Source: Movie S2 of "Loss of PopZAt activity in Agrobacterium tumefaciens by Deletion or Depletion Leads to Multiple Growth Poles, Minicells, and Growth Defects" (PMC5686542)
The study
A. tumefaciens is a rod-shaped bacterium that normally elongates by adding new cell wall at one end only, the growth pole; the other end, the old pole, is inert. PopZ sits at the growth pole. The authors delete or deplete PopZ, and test which parts of the protein place it at the pole.

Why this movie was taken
It is one of two time-lapse movies of the popZ deletion strain (ΔpopZ, coding sequence removed from the circular chromosome), made to examine the protein's role in growth and division. Single greyscale transmitted-light view, with no fluorescent marker. According to the methods, time-lapse cells were held in a microfluidic chamber with a 0.7 µm ceiling, perfused with LB medium, and imaged every 10 min; 37 frames would then cover about 6 h, but no clock is printed and the interval is not stated for this file. No scale bar is visible. The large round object at lower right is not identified in the paper.

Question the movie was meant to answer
How do cells without PopZ grow and divide over time, and what shape do they take?

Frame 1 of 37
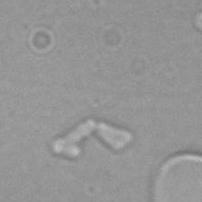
The system is two *Agrobacterium tumefaciens* cells lacking PopZ, held almost flat under a low ceiling and fed with LB. In wild-type cells, other work shows that new wall is inserted at a single growth pole, while the old pole stays inert. Before division, growth shifts to mid-cell, where the septum forms, and each daughter then grows from the new pole made there. PopZ, a self-assembling scaffold, sits at the growth pole, where it also tethers the centromere of chromosome I [PMC5553026]. Deleting it tests whether cells can still confine growth to one site, place a septum and give each daughter a regular rod shape.

The cells already depart from a simple rod as the movie opens. The left-hand one runs as a rod and then doubles back at its far end in a short arm, which could be a branch from a misplaced or split growth zone, or a small second cell lying against it. Its neighbour, touching it at one tip, is narrow there and broadens into a blunt, two-cornered end, as if wall growth at that pole has spread or begun to divide in two; two cells side by side would look similar. Without a marker or earlier frames, neither active growth nor which pole is old can be read yet.

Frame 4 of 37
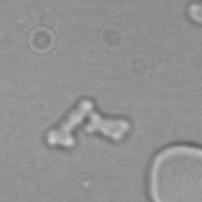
The left cell is elongating from the pole that faces its neighbour. It becomes about a fifth longer, and most of that shows even between frames of similar focus. Its forked far end stays almost still relative to the chamber while the facing tip pushes up and past the neighbour's tip. The two cells change from touching tip to tip to crossing at a tighter angle, with a clear gap below their remaining close approach. They may be sisters growing from new poles at a shared division site, but two unrelated cells in contact would look similar.

Sharper focus also clarifies their shapes. The left cell's short arm now reads better as one lobe of a forked pole than as a separate cell. The right cell, two-cornered at its far end, now also shows two lobes at the end facing its neighbour. That fork appears within one step, too abruptly to be credited to wall growth alone; the cell probably rolled as it was pushed. The forks at the far ends were there from the start, so they probably record earlier splitting or spreading of growth zones without PopZ.

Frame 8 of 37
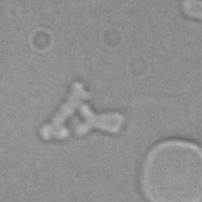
Both cells are growing mainly from the ends that face each other, and those growth poles are widening or splitting. In the right cell, the two lobes facing its neighbour lengthen and spread apart into a clear Y, while its blunt, two-cornered far end hardly changes. The left cell lengthens by a further sixth or so and its upper pole broadens, then shows a side bump by the end; its far fork keeps nearly the same spacing. The bump is recent enough that a slight roll could exaggerate it.

Growth at the facing ends fits sisters elongating from new poles made at a shared division site, with the far ends as inert old poles. Growth in these cells without PopZ is therefore still polar, but not confined to one compact tip; wall synthesis probably divides between two sites. The right cell's facing fork is still being built, so a roll cannot account for all of it. Neither cell divides here.

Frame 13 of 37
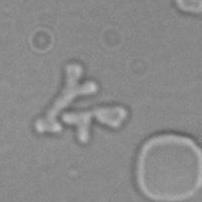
The right cell is dividing where its fork meets the blunt body, while the left cell builds its side bump into a true branch. A constriction cuts in at that junction, and the two-armed part then swings about it while the blunt part turns little. They now meet only at a narrow point. Such hinging suggests that the septum has closed, though a last wall link may remain. Cells lacking PopZ can therefore still build a division site, probably with FtsZ and its partners, but here it splits an already branched cell into a V-shaped daughter and a wedge-shaped one. Whether each has a full chromosome cannot be seen.

The left cell's branch lengthens steadily alongside its main tip, so the bump was not just a roll. The main tip also widens and becomes two-cornered, perhaps starting another split. Its far fork barely changes, which supports an inert old pole and wall synthesis divided among sites at the growing end.

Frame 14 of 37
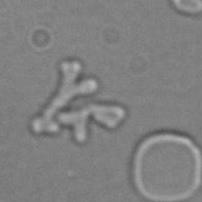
The left cell's main growth tip is splitting again. Two-cornered in the last note, it is now wider and has two distinct lobes with a shallow notch between them, flaring from a narrower neck. Focus shifts slightly between the frames and may sharpen the lobes, but the broadening supports the second split I suggested. Without PopZ, wall synthesis at this pole probably divides between two sites, repeating the process that produced the side branch. That branch has also become broader and rounder at its end, so its own growth zone may be spreading. The far fork again stays much the same, as expected of an inert old pole.

The two daughters of the right cell have not separated. The constriction persists, but a narrow bridge still runs along their upper edge and they bend slightly about it. Septum closure is therefore less certain than I suggested: cytokinesis may be incomplete, or only the wall link may remain uncut.

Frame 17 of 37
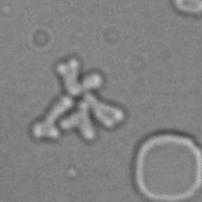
The left cell has now divided, and the right cell's daughters appear to have completed their separation. The left cell's stem narrows just below its branch junction, then parts abruptly in the last step: a gap opens, the old-pole daughter shows a rounded new end, and the branched daughter tilts away. The slow part was probably septum building, and the snap the cutting of the last wall link by hydrolases.

Both divisions fell where the old-pole part meets the branched, growing part. Without PopZ, the division machinery still finds a site between them, but one daughter inherits all the recently grown tips. The old-pole daughters are not regular rods either: the left one keeps its older fork, and the right one its broad, two-cornered end. DNA content cannot be seen here; other work finds that divisions in this mutant often leave daughters without DNA [PMC5553026].

The right cell's daughters fold sharply about their bridge until their new ends lie side by side with a slot between them, so the bridge was probably a late wall link, though a contact at the apex may persist. The branched left daughter's side arm also has a narrower neck, perhaps a second division site or an effect of its tilt.

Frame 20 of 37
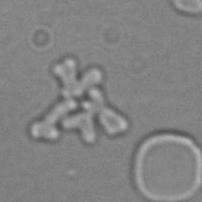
The daughters have resumed growth, mainly at the new poles made by the last divisions. The wedge-shaped daughter shows it best: its narrow new end lengthens into a rounded stalk and slides past its sister's, while its broad old end stays broad. The two new ends are now distinct and staggered, so separation at the apex looks complete, although the cells still touch along their sides. The V-shaped daughter and the left old-pole daughter lengthen only slightly, and the latter's far fork persists, again consistent with an inert old pole.

The branched left daughter broadens at its new pole from a rounded end into a two-cornered base, most clearly in the last step. Without PopZ, wall synthesis there is probably spreading or splitting soon after division, though softer focus and contact with its sister blur that corner. Its side arm lengthens, and the arm's neck fills out rather than tightening, so the second division site I suggested is unlikely; tilt better explains that narrowing.

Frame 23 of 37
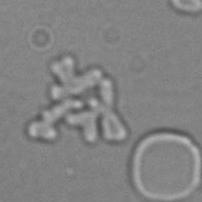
The daughters are lengthening chiefly from their new poles. The wedge-shaped daughter extends its stalk steadily past its sister, and its tip turns blunt and nearly square while its broad old end stays similar in size. A waist now sharpens between stalk and wedge, perhaps an early division site; because the V-shaped daughter's neck touches there, overlap could exaggerate it.

The branched left daughter turns one corner of its two-cornered base into a distinct stub that pushes outward, almost in line with its side arm. The broadening in my last note was therefore real growth, but mostly toward one side. The stub's end is widening too, so wall synthesis without PopZ may be spreading again at this young pole.

The left old-pole daughter extends a slender new end and gains a small shoulder beside its far fork. If that shoulder persists, it would suggest growth or constriction away from the new pole; a slight roll could also show it. No cell visibly divides.

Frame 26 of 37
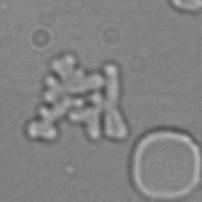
The branched left daughter is multiplying its growth sites. Its young-pole stub first widens, then splits into two rounded lobes with a notch between them, confirming the spreading suspected earlier. Its side arm swells at the end rather than lengthening, and a bump emerges in the crook between this arm and the forked main tip, clearest in the last step. Without PopZ, wall synthesis probably keeps dividing at young poles and may also start on the flank, though the bump needs to persist to exclude a roll.

The left old-pole daughter's shoulder has persisted and become a distinct bud beside its far fork. The fork's tips still look inert, but my view that this end does not grow was too strong: wall is probably being added just beside it.

The wedge-shaped daughter still extends one slender stalk from its new pole, so a single tip can dominate for a time. Its waist remains but does not part, and no cell visibly divides.

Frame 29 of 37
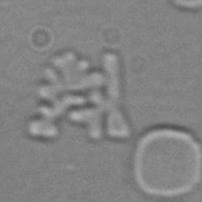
The branched left daughter has turned its flank bump into a real extra growth site. The bump persists through changing focus and pushes steadily out as a rounded lobe between the forked main tip and side arm, so a roll no longer explains it. The two lobes of its young-pole stub also move apart as the notch between them opens, while the older fork and side arm change less. Without PopZ, wall synthesis is probably shared among several sites that are not equally active.

The wedge-shaped daughter instead lengthens steadily through its single stalk, while its broad old end stays put. The stalk's tip is becoming square again, perhaps before splitting, although softer focus could flatten it. Its waist has not parted, so it may be a stalled or slow division site, or simply the junction between old and new wall.

The left old-pole daughter, which had been extending its slender new end, hardly lengthens now; that end stays bent beneath the branched daughter, so crowding may be holding it, or its growth may have paused. Its bud hardly grows, and the V-shaped daughter changes little. No cell visibly divides.

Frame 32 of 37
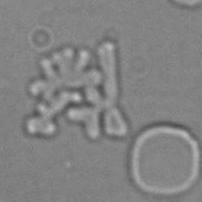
The branched left daughter is now growing at several tips at once without dividing. Its flank lobe lengthens into a finger, and both lobes of its young-pole stub push outward: the upper one becomes a slim arm, the lower a broad knob. These shifts build through the blurrier frames, so the sharper last view only clarifies them. The older forked main tip barely advances, and the side arm's end broadens rather than extending. Six tips now share one cell body, so without PopZ new growth sites probably form faster than divisions can part them, and not all stay equally active.

The wedge-shaped daughter still elongates through its single stalk, but its tip is now flared and unevenly two-cornered, supporting the split I suspected, though focus may exaggerate it. Its waist remains unparted and its broad old end unchanged. The V-shaped daughter, quiet until now, extends a short stub from its new pole. The left old-pole daughter changes little.

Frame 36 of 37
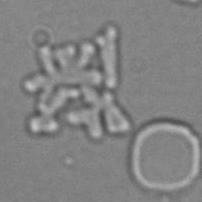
The wedge-shaped daughter has divided, handing its growing stalk to one new cell and its broad old end to the other. The stalk narrows and then parts in the last step, leaving two rounded new ends across a gap; a slow septum followed by quick cutting of the last wall would explain that pace. The break lies in the stalk beyond the waist, so that waist was probably not the division site I suspected. The old-pole cell keeps a short neck.

Before parting, the stalk tip splits unequally: one corner extends as the main tip, the other becomes a small side bud. The split was therefore real, and without PopZ two sites probably compete, one dominating.

The branched left daughter remains undivided; its slim arm lengthens and its knob pushes outward, while its older fork barely changes. It also sends a seventh, thin outgrowth from beneath its young pole toward the old-pole daughter's bud. That process first stands clear of the bud, and the gap between them then fills from the branched daughter's side. By the end the two look continuous, but the bud has hardly moved, so this is more probably two cells touching than one.

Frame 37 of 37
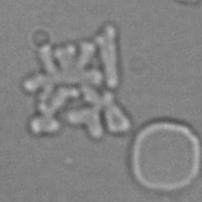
The new division holds: the stalk cell and the wedge-shaped old-pole cell keep a gap between two rounded ends, and the stalk cell tilts slightly, so they are now probably free of each other.

The branched daughter's thin process now narrows just above the rounded knob of the old-pole daughter's bud. This supports two tips meeting end to end, though softer focus could also sharpen such a pinch. The branched daughter's arm nearest the stalk cell flattens from a round end to a two-cornered one, perhaps starting another split; one frame cannot settle that. Other tips hold their shapes.

Over the movie, cells without PopZ still elongate and divide, and growth still favours young poles. What they lack is a single, compact growth site: tips split, buds form on flanks, and divisions share the branches unevenly. Forks left at old poles keep almost the same spacing to the end. Whether each cell received DNA remains unseen.

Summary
*Agrobacterium* normally builds new wall at one growth pole, then at mid-cell before division, giving each daughter a new pole. Here cells lacking PopZ still elongate and divide, but do not keep growth at one compact site. Times assume 10 min per frame, which is not stated for this file.

Two cells, perhaps sisters, open the movie already misshapen. The left cell grows from its facing end from the start, becoming about 40% longer by about 70 min (frame 8), and by then both facing ends are broadening or forking. The right cell constricts by about 120 min (frame 13) and its daughters look separate by about 190 min (frame 20). The left cell divides at about 160 min (frame 17). Both divisions pass the growing branches to one daughter, while the left old-pole daughter keeps an older fork. The branched left daughter then adds tips at its young pole and flank, reaching six by about 310 min (frame 32) and a seventh, thin one by about 350 min (frame 36), and does not visibly divide. The wedge-shaped daughter grows one stalk and divides at about 350 min (frame 36). Two cells have become five.

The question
Cells without PopZ grow mainly from young poles, but those tips widen, fork and sometimes bud from the flank, producing Y-shaped and many-armed cells. They still divide, with unequal sharing of branches. The movie answers clearly for shape: frames 8, 13 and 20 show forking, and frames 29 and 37 the many-armed cell. It answers partly for growth and division. Frames 13, 17, 20 and 36 show three divisions, but only two starting cells are followed, late contacts hide some boundaries, and wall synthesis is inferred from outline. There is no wild-type comparison here, so the movie alone cannot assign the defects to PopZ loss or say whether growth is slow. Another study of a popZ deletion also saw growth poles split into Y-forms, and measured a doubling time 40% longer than the parent's [PMC5553026].

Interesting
1. Of the four daughters, only the wedge-shaped one divides again, about 19 frames after the first divisions. The branched left daughter gains tips without visibly dividing for 20 frames, but the V-shaped and left old-pole daughters, with fewer tips, do not divide either. Many tips may compete for, or misplace, the division machinery, but tip number alone does not explain the pattern. The wait may also be too short: in the companion movie of the same strain, a branched daughter divides about 25 frames after its birth. I am confident of the counts, not the cause. Follow FtsZ and a DNA label together for longer.

2. Old ends keep their forks or corners through division, with nearly constant spacing between the lobes, so a past growth error may be inherited as shape. The left old-pole daughter's bud beside its fork (frames 23–26) suggests the neighbouring wall can grow. Persistence is fairly certain; the bud's wall source is not, and its later contact with the branched daughter's thin process complicates it. Pulse-label new wall with fluorescent D-amino acids and chase.

3. The V-shaped daughter extends only a short stub after division, far less than its wedge-shaped sister. It may have received too little DNA, since daughters lacking DNA are common in this mutant [PMC5553026], though crowding could limit it. This is a guess. Label chromosome origins and DNA, and compare growth between sisters.

